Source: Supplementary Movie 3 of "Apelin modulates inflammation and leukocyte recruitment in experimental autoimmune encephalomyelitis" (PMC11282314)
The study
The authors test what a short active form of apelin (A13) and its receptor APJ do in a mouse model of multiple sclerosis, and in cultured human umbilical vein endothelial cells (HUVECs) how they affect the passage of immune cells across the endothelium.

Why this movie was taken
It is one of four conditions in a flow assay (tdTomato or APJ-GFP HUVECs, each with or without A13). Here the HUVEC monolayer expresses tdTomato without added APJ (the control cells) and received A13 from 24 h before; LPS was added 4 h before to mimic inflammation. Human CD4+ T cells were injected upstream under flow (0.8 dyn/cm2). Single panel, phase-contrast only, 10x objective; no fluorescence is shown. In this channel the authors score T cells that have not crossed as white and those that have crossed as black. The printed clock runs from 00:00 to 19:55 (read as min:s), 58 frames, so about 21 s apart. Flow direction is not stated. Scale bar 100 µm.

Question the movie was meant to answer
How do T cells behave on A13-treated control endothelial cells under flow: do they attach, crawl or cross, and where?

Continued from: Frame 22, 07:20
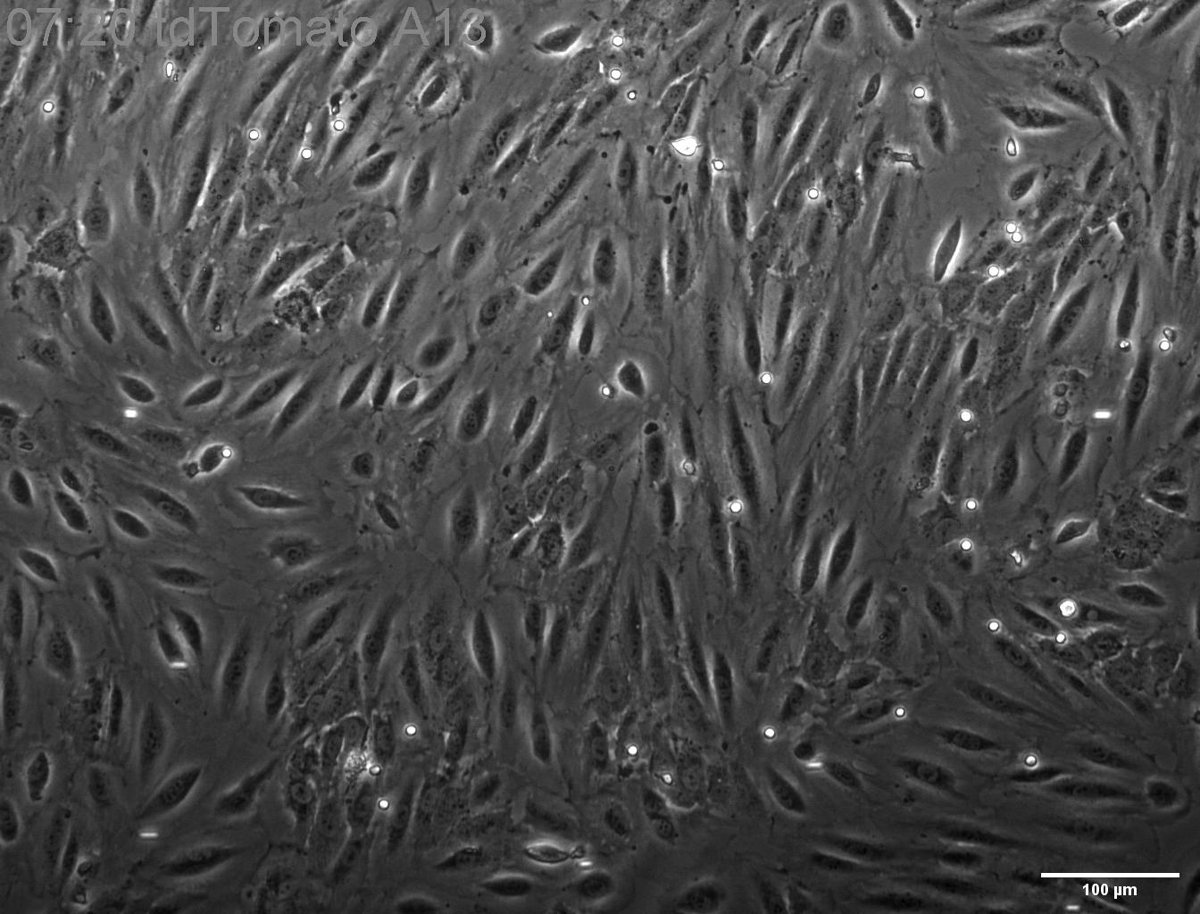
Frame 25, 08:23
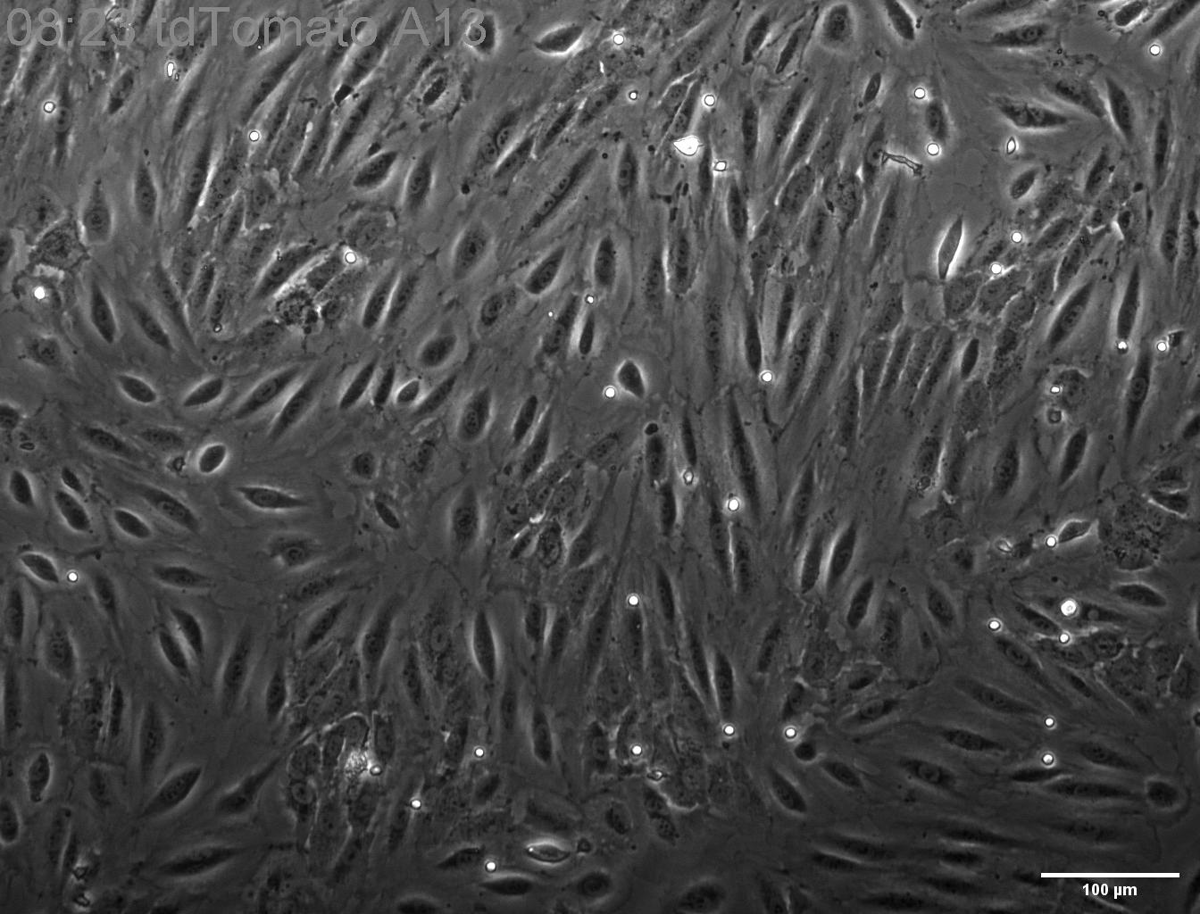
The endothelium now shows its first convincing crossing. Near the right edge, the upper of two touching T cells, a small bright cap at 07:20, was dark by 07:41 and is still dark at 08:23, while its partner stays white and round. Lasting darkening with a shrinking cap fits a T cell squeezing through and flattening beneath the endothelium; the route cannot be seen.

Most T cells on the luminal side either brake to a hold or crawl, while supply drops: several dashes passed at 07:20, and none is visible now. Given the earlier pulses, this may be a lull. In the lower monolayer, one T cell slid about 19 µm and then nearly stopped. Another, at the lower right, slowed from about 2.5 to 0.6 µm/s, probably through progressive integrin bonding. Weak holds still fail: one of the touching upper-right pair left.

The spreading central cell moved another 7–8 µm across the flow, and an irregular T cell at the right crept about 13 µm upstream and across. Drag would not carry it upstream, so active crawling is likely. On the granular patch, one dark-rimmed cell has rounded up bright again and its neighbour remains dim, so neither has clearly crossed.

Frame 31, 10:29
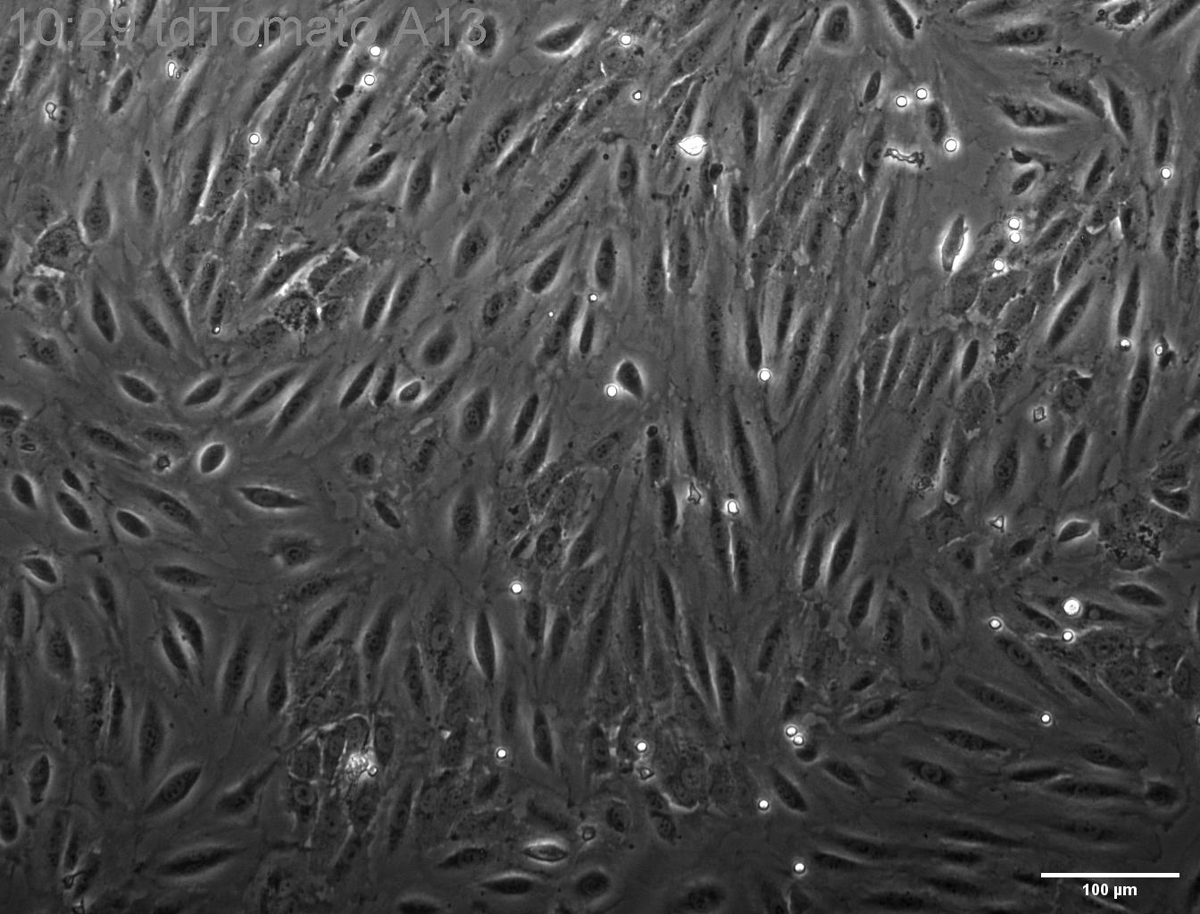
Several more T cells have now crossed the endothelium. On the right granular patch, the cell that had turned bright shrank to a point at 08:44 and has been dark since 09:05. It then moved about 14 µm around the endothelial nucleus while staying dark, as expected of a T cell migrating beneath the monolayer. The irregular upper-right crawler was part dark at 08:44 and has also been dark since 09:05. Beside the large debris, the T cell held there since 02:47 was white at 09:26, shrank to a small bright cap with a dark edge at 09:47, and was dark at 10:08 and 10:29. The first crossed cell, near the right edge, is still dark. Whether the routes were junctional or transcellular cannot be seen, and neighbouring endothelial cells show no lasting gap.

The other body on the granular patch is lobed and bright-edged about 10 µm upstream, so its earlier darkness was luminal spreading.

Elsewhere, one upper-right T cell slid about 13 µm and stopped, and several stayed arrested. Two cells near the bottom apparently rolled on at 1–4 µm/s.

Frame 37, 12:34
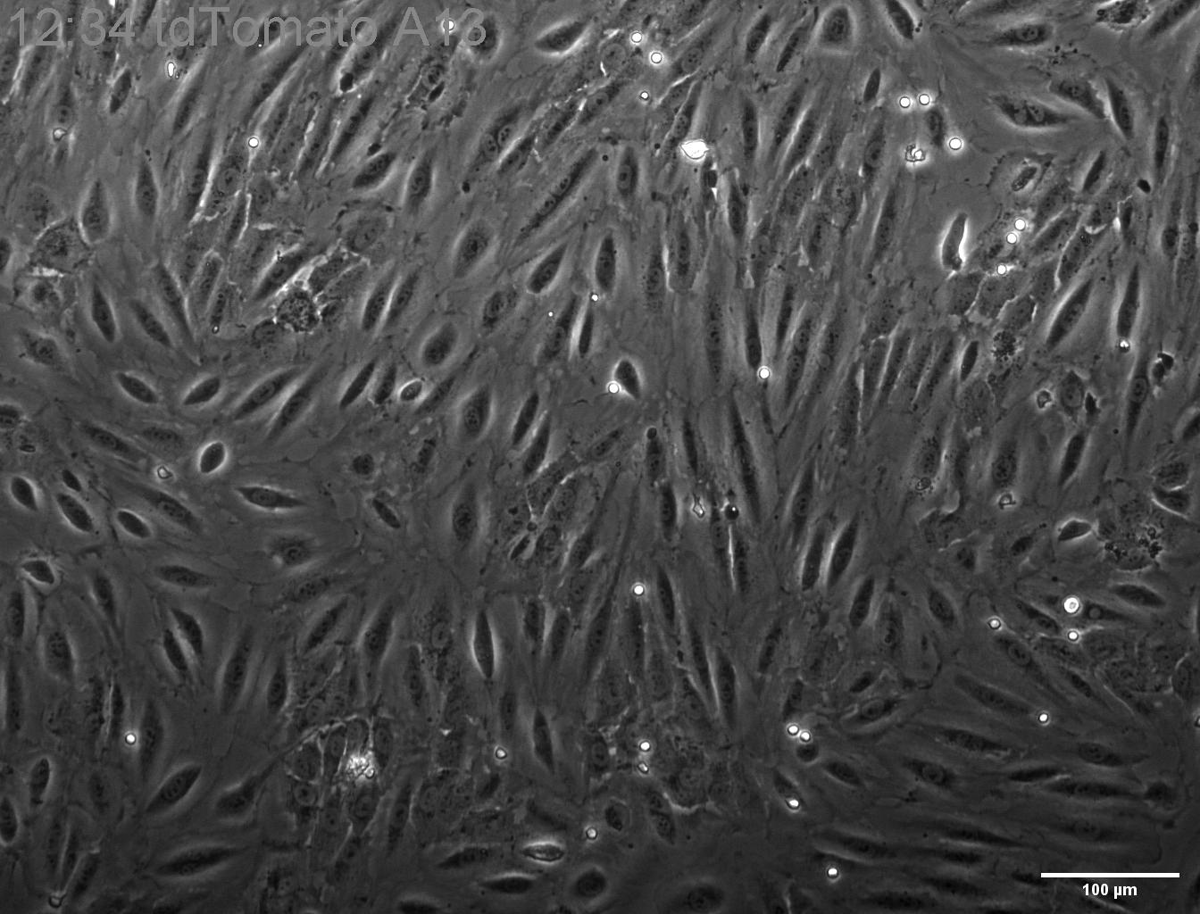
Two more T cells cross the endothelium. Near the centre, at the end of a spindle-shaped endothelial cell, one stayed put and white until 11:32, shrank to a smaller bright cap at 11:52, and was dark at 12:13 and 12:34 with only a tiny bright point. Near the right edge, the white partner of the first crossed T cell shrank from 11:11 to a point and is dark at 12:34, so both of that touching pair have passed at one place. Arrest is thus followed by squeezing through, with the optical switch taking about 20–60 s. The tapered endothelial edge at the centre fits a junctional route, but the contact itself is unresolved.

Crossed cells keep moving: the dark one by the right granular patch travelled about 20 µm in 2 min (0.16 µm/s), probably beneath the endothelium. The spreading central cell crept about 10 µm and remains bright-edged, so its crawling has not yet led to crossing.

Adhesion still strengthens in late rollers. One held until about 11:11, rolled roughly 43 and 29 µm in successive intervals, then about 9 µm, probably as integrins took over. Neighbouring endothelial cells show no lasting gaps.

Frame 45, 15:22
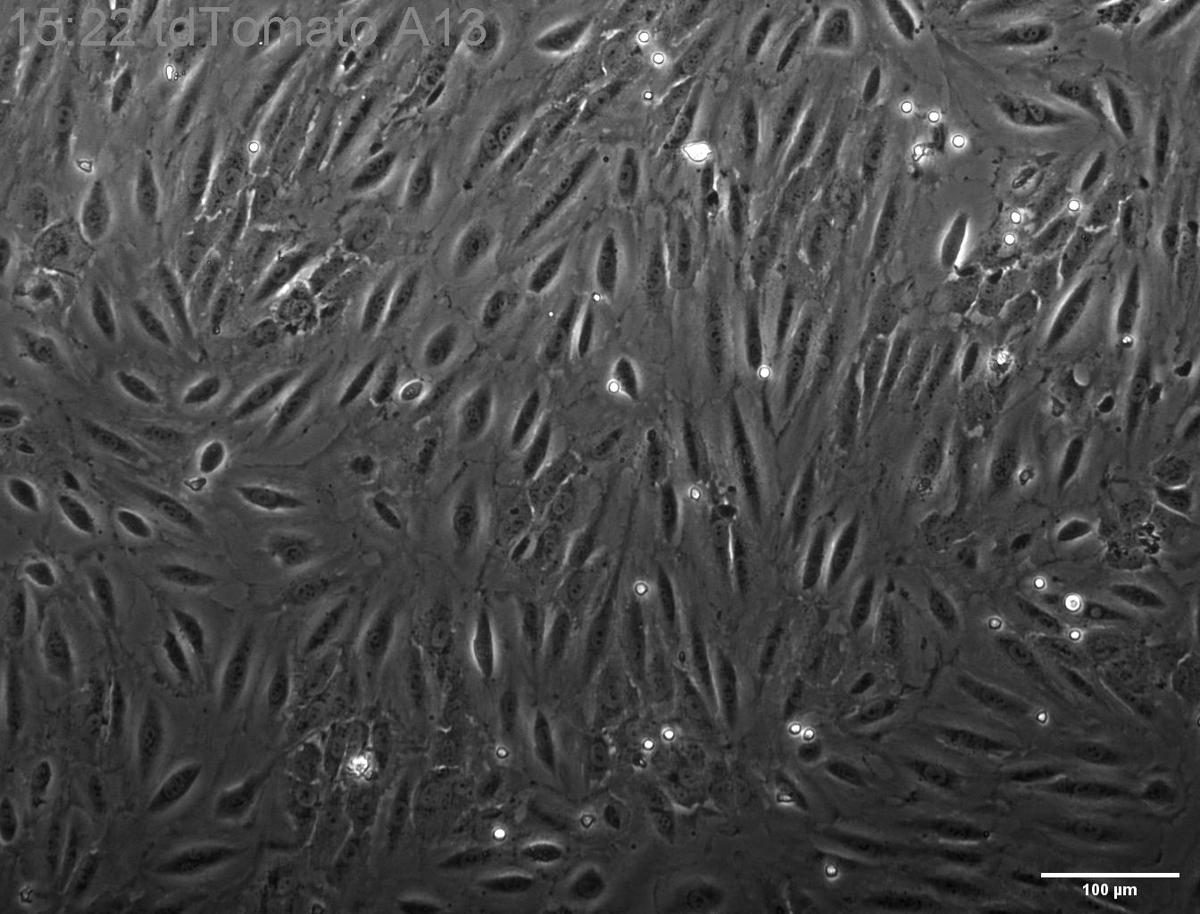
Two more T cells cross the endothelium, ending about 20–25 µm apart, along a bright-edged border beside a spindle-shaped cell at the upper right. The lowest of three T cells in a row was white until 12:55, shrank to a bright point in a dark body by 13:37, then stayed dark and spread. Its neighbour at the spindle's base was bright-edged and lobed until 13:37 and dark from 13:58. Closely spaced crossings suggest a permissive stretch of border, perhaps a loosened junction; uneven endothelial ICAM-1 is known to set such hotspots for other leukocytes (PMC9827561), though chance or damage could contribute.

Earlier crossers stay dark, supporting lasting passage, and the two near the right edge are moving apart, as expected of cells free to migrate beneath the monolayer. On the lower granular patch, another T cell has shrunk to a bright point over a growing dark body, so it is probably part-way through.

Late arrivals still roll and brake unevenly: one moved at about 5 µm/s, then between 1 and 4 µm/s, while another stopped beside a held cell on the lower granular patch. A dark, granular endothelial cell brightened from 14:19, probably retracting or dying.

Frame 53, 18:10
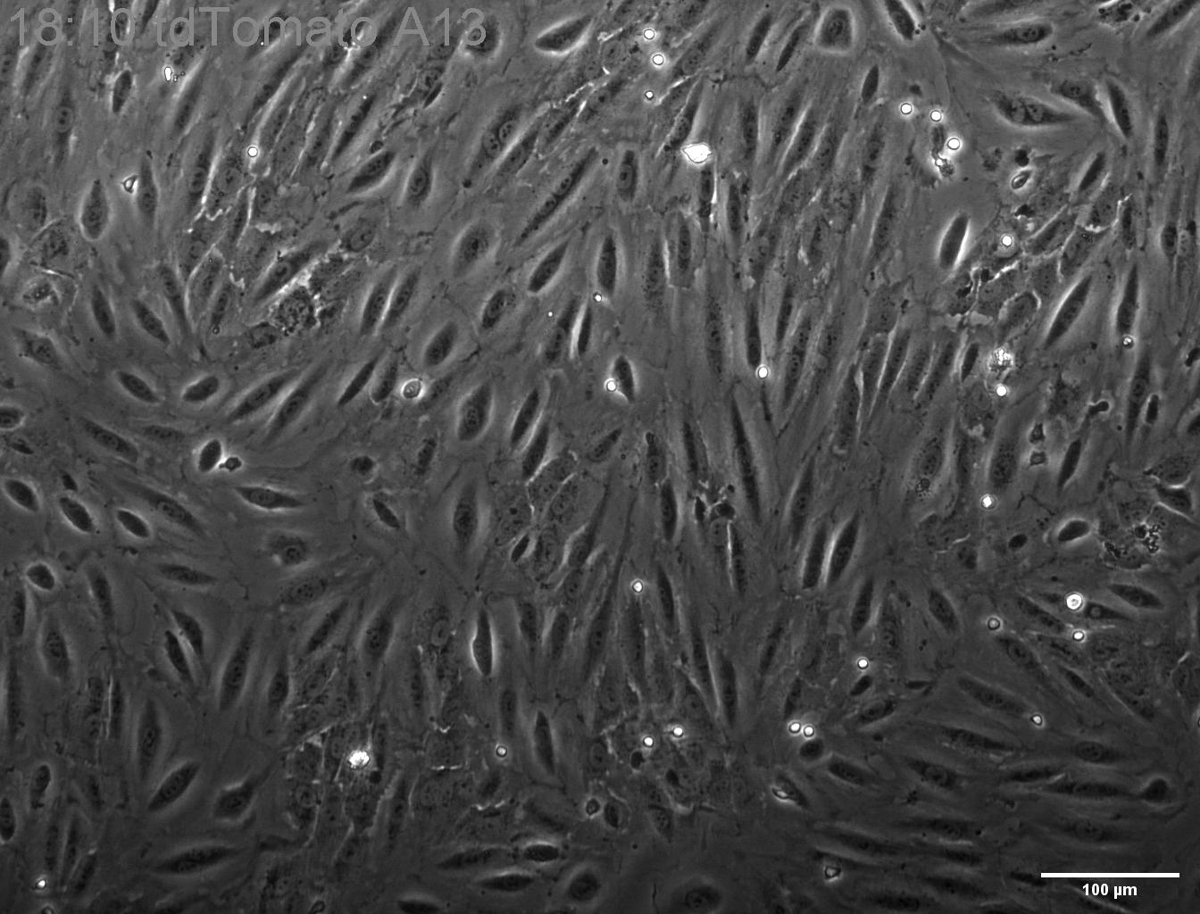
Crawling has now led to crossing: the spreading central T cell was still small and bright-edged at 15:43, dark by 16:25, and has stayed dark beside the cell that crossed there earlier. In the upper-right row, another T cell shrank by 17:07 and was dark from 17:49, while its neighbour stayed white. Two T cells on granular endothelium lower down crossed more slowly: the one against the lower-left patch shrank from about 15:00 and was dark by 17:07, and the one on the lower patch lost its last bright point by 18:10. Repeated pairing of crossings suggests permissive sites, although the route is unresolved.

Other cells only look dark at times. One beside a rounded endothelial cell on the left, and the two approaching each other at the right, alternate between bright-edged and dark, so they are probably still spreading and crawling on the luminal side. An irregular T cell at the upper left travelled steadily for about 35 µm at 0.2 µm/s, typical of active crawling.

Capture continues: one T cell probably rolled at several µm/s, then nearly stopped beside a granular endothelial patch, while two arrested cells elsewhere left. The monolayer shows no lasting gaps.

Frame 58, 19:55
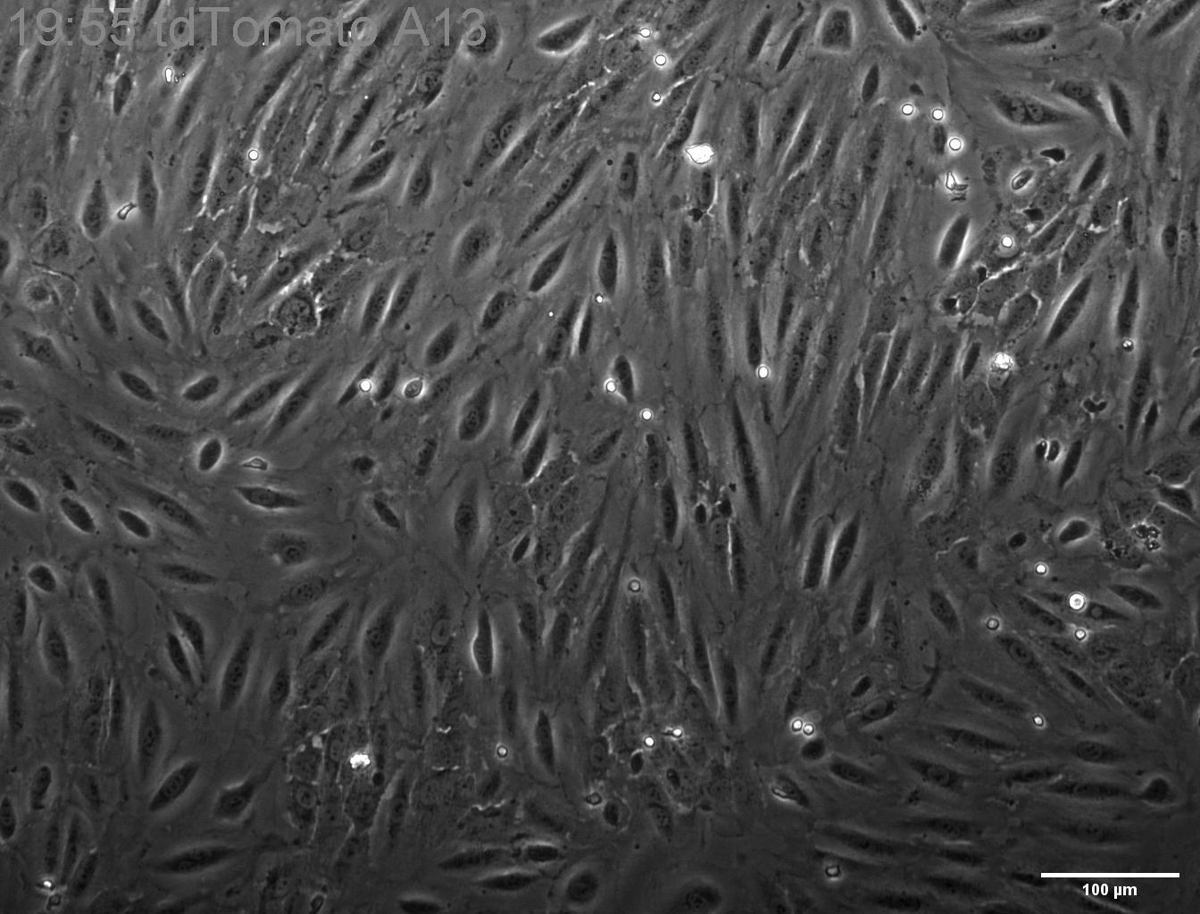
T cells are now crawling on both sides of the endothelium while late arrivals still roll in. At the upper right, a T cell that stayed dark throughout travelled about 22 µm at 0.2 µm/s, with most of the movement after 18:52, which is good evidence for migration beneath the endothelium. Two bright-edged T cells, one at the upper left and one below the upper-right row, crawled about 17–20 µm across the flow, so they remain luminal.

The cell beside the rounded left-hand endothelial cell regained a bright edge and moved away, so it had probably not crossed. The converging pair at the right now touch and still flicker between bright-edged and dark, so their side of the endothelium stays uncertain.

The T cell braking beside the granular patch left by 18:31; another apparently rolled about 45 µm in 21 s.

About a dozen T cells have now darkened lastingly, including the central pair, those by the right edge and granular patches, and those along the upper-right border, while many others stay white. The monolayer shows no lasting gaps. These control cells therefore support attachment, crawling and crossing; A13's effect requires the untreated comparison.

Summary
This endothelium models an inflamed vessel wall, which slows T cells from flow, arrests them and lets some cross. In such endothelium, selectins and VCAM-1 support rolling, and integrins on ICAM-1 and VCAM-1 support arrest; none is labelled here. The confluent monolayer was nearly bare at 00:00. T cells arrived by 01:44, but most contacts failed within 21 s. Stable holding began between 02:47 and 03:08, while other cells rolled or slipped downstream, then braked or left. Delivery came in pulses and was low by 08:23, with some late arrivals.

Spreading began early: by 03:50 a few held T cells were elongated or had dimmed to dark-rimmed bodies. From about 05:00–06:40 several crawled at about 0.2–0.3 µm/s, across, along or against the flow. The first convincing crossing was at 07:41, when a white cell that had shrunk to a bright cap became dark and stayed so. About a dozen followed this course by 18:10, and some then moved on while dark, fitting migration beneath the endothelium. At 19:55 many T cells were still white, and the monolayer showed no lasting gaps.

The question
Mostly answered. On A13-treated control endothelium, T cells attach, some crawl and a minority cross. Attachment is clear from 03:08 onward, and several cells at 04:53 hold nearly the same sites at 19:55. Lasting darkening is seen at 07:41 and 12:34 (a touching pair near the right edge), 09:05 (right granular patch and upper right), 10:08 (beside the large debris), 12:13 and 16:25 (centre), 13:37 to 13:58 and 17:49 (upper-right border and row), and 17:07 to 18:10 (two lower granular patches). Many sites lie at cell edges, which suggests junctions, but phase contrast cannot separate junctional from transcellular routes. The untreated control movie of the same cells also shows arrest, crawling and lasting darkening, and ends with a similar number of compact bright bodies (37, against 41 here and 37 in untreated APJ-GFP). The A13-treated APJ-GFP movie ends with 16. That fits A13 needing added APJ to reduce attachment, but each is one field, the counts include some debris, and crossing was not counted in the other movies.

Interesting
Crossings recurred close together: a pair near the right edge, two near the centre, and two along one upper-right stretch of border with a third nearby. The first T cell may loosen a junction for the next, or these sites may carry more ICAM-1, as in leukocyte hotspots described elsewhere (PMC9827561), or be damaged. Confidence is moderate, as numbers are small. Live VE-cadherin imaging and comparison with randomised positions would test this.

Darkening was sometimes reversible: T cells on the right, at a bright endothelial tip near the bottom and at the left turned dark, then bright-edged again while crawling. Flattening on top, partial crossing or reverse passage could explain it, so brief darkness may overcount crossing; a shrinking cap followed by lasting darkness is the safer sign. I am fairly sure of the reversals, not their cause. Confocal z-stacks with a labelled endothelium would resolve it.

T-cell fates diverged: some held for about 15 min, still white and round, while others arriving in the same period crawled or crossed. T-cell subset, activation or local chemokine could decide this. Confidence is good for the pattern and low for the cause. Sorting T cells and staining ICAM-1 and chemokines after tracking would help.

